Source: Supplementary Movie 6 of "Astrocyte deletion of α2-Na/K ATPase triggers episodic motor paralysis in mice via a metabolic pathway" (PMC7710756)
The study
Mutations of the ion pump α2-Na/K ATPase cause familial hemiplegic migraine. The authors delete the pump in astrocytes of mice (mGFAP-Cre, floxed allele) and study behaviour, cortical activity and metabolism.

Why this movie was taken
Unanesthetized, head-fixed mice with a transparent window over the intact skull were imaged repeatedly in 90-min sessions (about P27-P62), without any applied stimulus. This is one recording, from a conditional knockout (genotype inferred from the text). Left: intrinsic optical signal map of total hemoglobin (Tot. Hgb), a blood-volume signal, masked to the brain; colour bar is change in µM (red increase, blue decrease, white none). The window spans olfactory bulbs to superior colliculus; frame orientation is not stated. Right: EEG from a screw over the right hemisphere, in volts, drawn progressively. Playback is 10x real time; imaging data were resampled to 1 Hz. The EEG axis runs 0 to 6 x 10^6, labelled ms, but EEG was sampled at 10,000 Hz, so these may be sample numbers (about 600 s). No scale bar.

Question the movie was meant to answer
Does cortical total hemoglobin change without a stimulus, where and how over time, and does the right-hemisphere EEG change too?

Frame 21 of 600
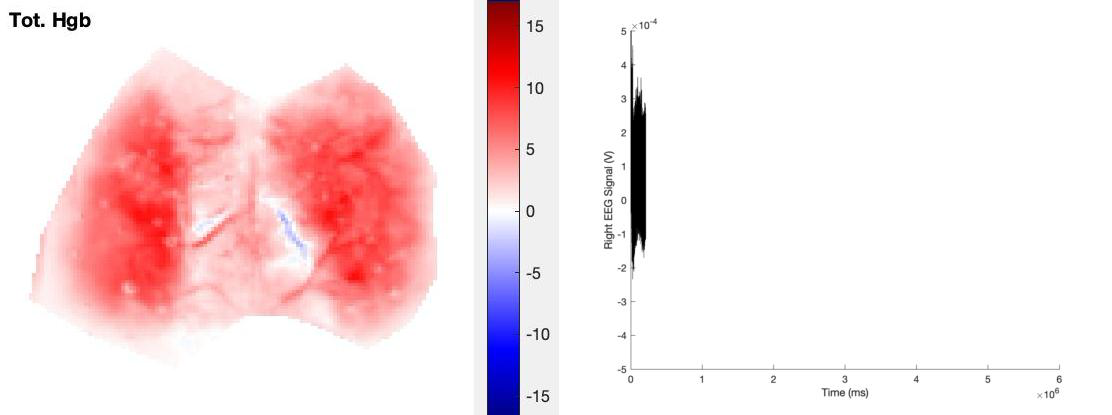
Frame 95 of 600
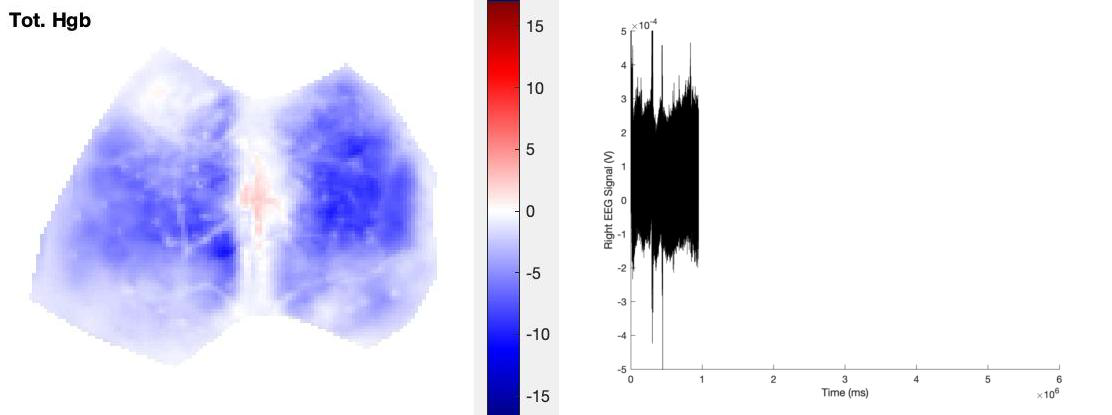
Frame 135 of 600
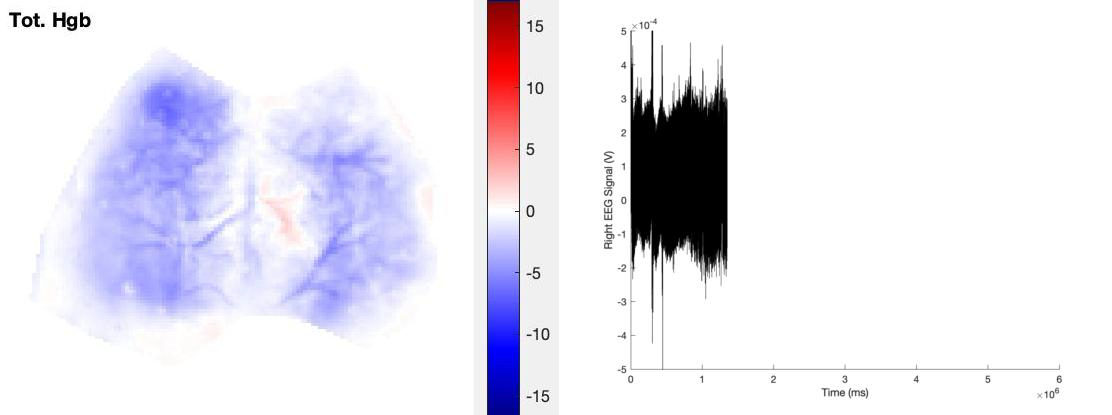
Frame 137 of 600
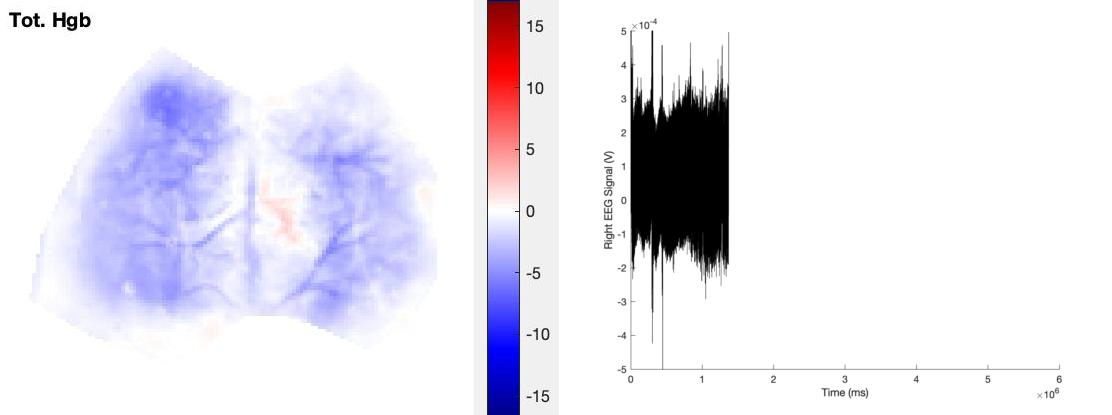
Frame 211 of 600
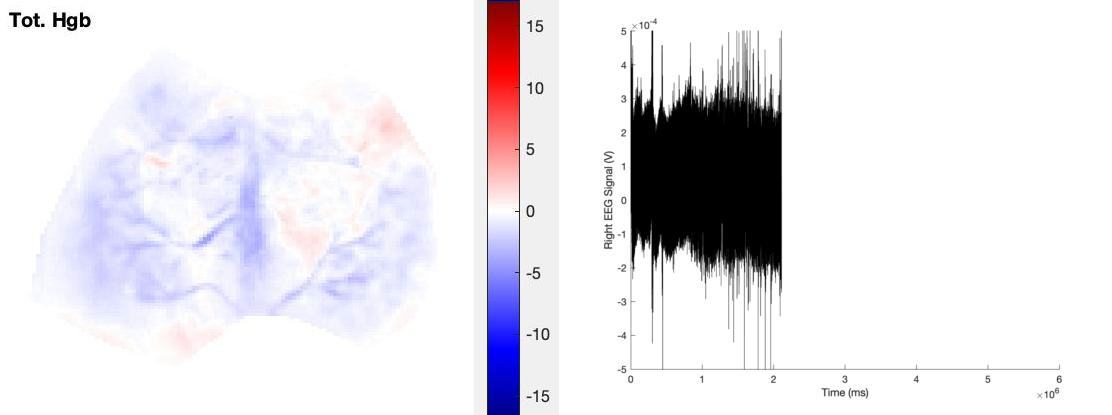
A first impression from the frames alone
Two fronts of vessel dilation run in the two hemispheres within seconds of each other, on different paths, without visibly crossing the midline. Seen: one hemisphere is flooded from one end toward the other, while the second fills from near its lateral edge toward the midline and stops there by about 30-35 s. Both are strongly filled by frame 37. Known: spreading depolarization travels through continuous grey matter and is usually confined to one hemisphere. Inference: two independent foci within seconds would be unlikely by chance. A shared trigger (bilateral neuronal discharge, brainstem or thalamic drive, callosal activity, a systemic change) acting on two cortices with poor potassium and glutamate clearance is more attractive. A subcortical or out-of-window path is possible too.

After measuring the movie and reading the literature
Two brain waves, one in each hemisphere, together
In one recording of one mouse lacking an astrocyte ion pump, two slow waves of blood-volume change swept the left and right cortex during the same minute, from different sides and without visibly crossing over, but the recording opens after both had begun, so what started them, and how far apart, cannot be read from it.

What cannot be tested comes first. The movie opens after both waves have begun, with no left EEG, no calcium and a single bilateral event. The interval between hemispheres and its cause are therefore out of reach.

What is seen is clear. At frame 1 the front half of the right cortex is at its blood-volume peak (about 7 µM), while a rear-medial region has yet to be reached. On the left, a straight band of rising haemoglobin has just come in from the lateral edge. Over the next 35 s the left band marches to just short of the midline, and the right front sweeps backward and inward. Directions are not mirror images and speeds are similar, 2.35 and 2.6-2.7 binned pixels per second. Both hemispheres then lose blood volume, near frame 100.

One method applied to six movies finds two travelling fronts in this one only. Here arrivals spread over frames 6-28 on the left (R2 0.98) and 5-34 on the right (R2 0.89). In Movies 10 and 11, right fronts are found (R2 0.99 and 0.98) and no left pixels pass, so light spill is unlikely. Some results went against me: an unselected right-hand fit gave R2 0.02, fit quality alone can be high on a handful of pixels, and whole-window steps in Movies 7 and 9 pass the rate threshold, though within 1-3 s. Movie 5 is a weak control because its rise precedes the movie. The plotted right EEG lacks the slow deflection of other events, although the paper calls it low-voltage activity.

That both fronts are depolarization waves is inferred. A shared trigger is plausible, because the paper reports only about 0.1 events per hour, but chance, an unseen route under or around the window, or a seizure before the recording began also fit.

The paper already has this event. It writes of 'unilateral and bilateral events with distinct origins and directions of spread', lists sCSD2 as its one bilateral event of seven, shows both hemispheres in stills and measures the left front. The right-hand path and the timing between sides are not described in what I read.

Elsewhere, near-simultaneous depolarization in both hemispheres follows seizures in rats. Scn1a mice had only unilateral waves, and bilateral ones in Kcnq2 knockouts are cited second-hand. Evoked waves in a different α2 mutant stayed on one side.

Verdict: real, correctly seen, already reported as bilateral; the trigger is untested.

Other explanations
1. Two independent events that coincided (about 15%). For: 1 bilateral event of 7, interval unknown. Against: at about 0.1 events/h chance overlap within a minute is rare (inference, assuming random timing).
2. One wave reaching the other side by an unseen path, ventral, subcortical or round an end (about 20%). For: both fronts come in from the rim side and the first part is missing. Against: inside the window the left frontal pole fills late and the left front enters laterally. An unseen route cannot be excluded.
3. Systemic surge or movement as the cause of the fronts (under 5%). Against: oriented fronts with arrival spread over 22-29 s; whole-window surges look different, arriving within 1-3 s (Movie 9 left, frames 591-592; Movie 7 right, frames 92-95). A slower shared component may be systemic.
4. Light spill or processing, including global signal regression (under 3%). Against: 0.00 of left pixels in Movies 10 and 11; both hemispheres positive together, about +4 µM, which full global regression would remove.
5. Seizure-driven multifocal depolarization, one form of the common cause (about 15 of the 60 points). For: precedent in rats. Against: no evident discharge in the plotted EEG; the pre-onset EEG is missing.
Common cause 60, rival 2 20, rival 1 15, other 5.

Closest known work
Nearest: PMC7710756 (source; passages and figures opened), same event, reported as bilateral with left lateral-to-medial spread. Left as new: only the right front's measured path and the arrival maps, a detail of a reported event.
PMC13607438 (opened, passages): seizures in rats, SD nearly simultaneous in both hemispheres, read as multifocal initiation. Same idea; differs in being drug-induced and electrical.
PMC10445687 (opened, passages): Scn1a-deficient mice, 160 spontaneous SDs always unilateral, after a bilateral EEG prodrome. It also says most SDs in Kcnq2 conditional knockouts were bilateral, citing Aiba and Noebels 2021, which I did NOT open.
PMC6240030 (opened, passages): α2 G301R mice, KCl-evoked CSD absent contralaterally.
PMC6952313 (opened, passages): spontaneous CSD in FHM3 mice; the passages do not settle bilaterality.

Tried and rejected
Left-right range ratio as a test of bilaterality: 0.89 here, 0.18-0.74 in the others, which goes against using it; colour ranges and shared drift confound it. Native pixel size: the 8-px period is probably video compression, so speeds stay in px/s. Movie 7 as a second bilateral case: left calcium wave only; in a check 51% of its right pixels pass the rate threshold with R2 0.82, but arrivals fall within frames 92-95, a near-synchronous step. Movie 9 left: 72% pass, all at frames 591-592, R2 0.20, again synchronous. Movie 5 is a weak control for rising fronts, since its rise precedes the movie (right only 4% of pixels). EEG trigger before onset: not testable.

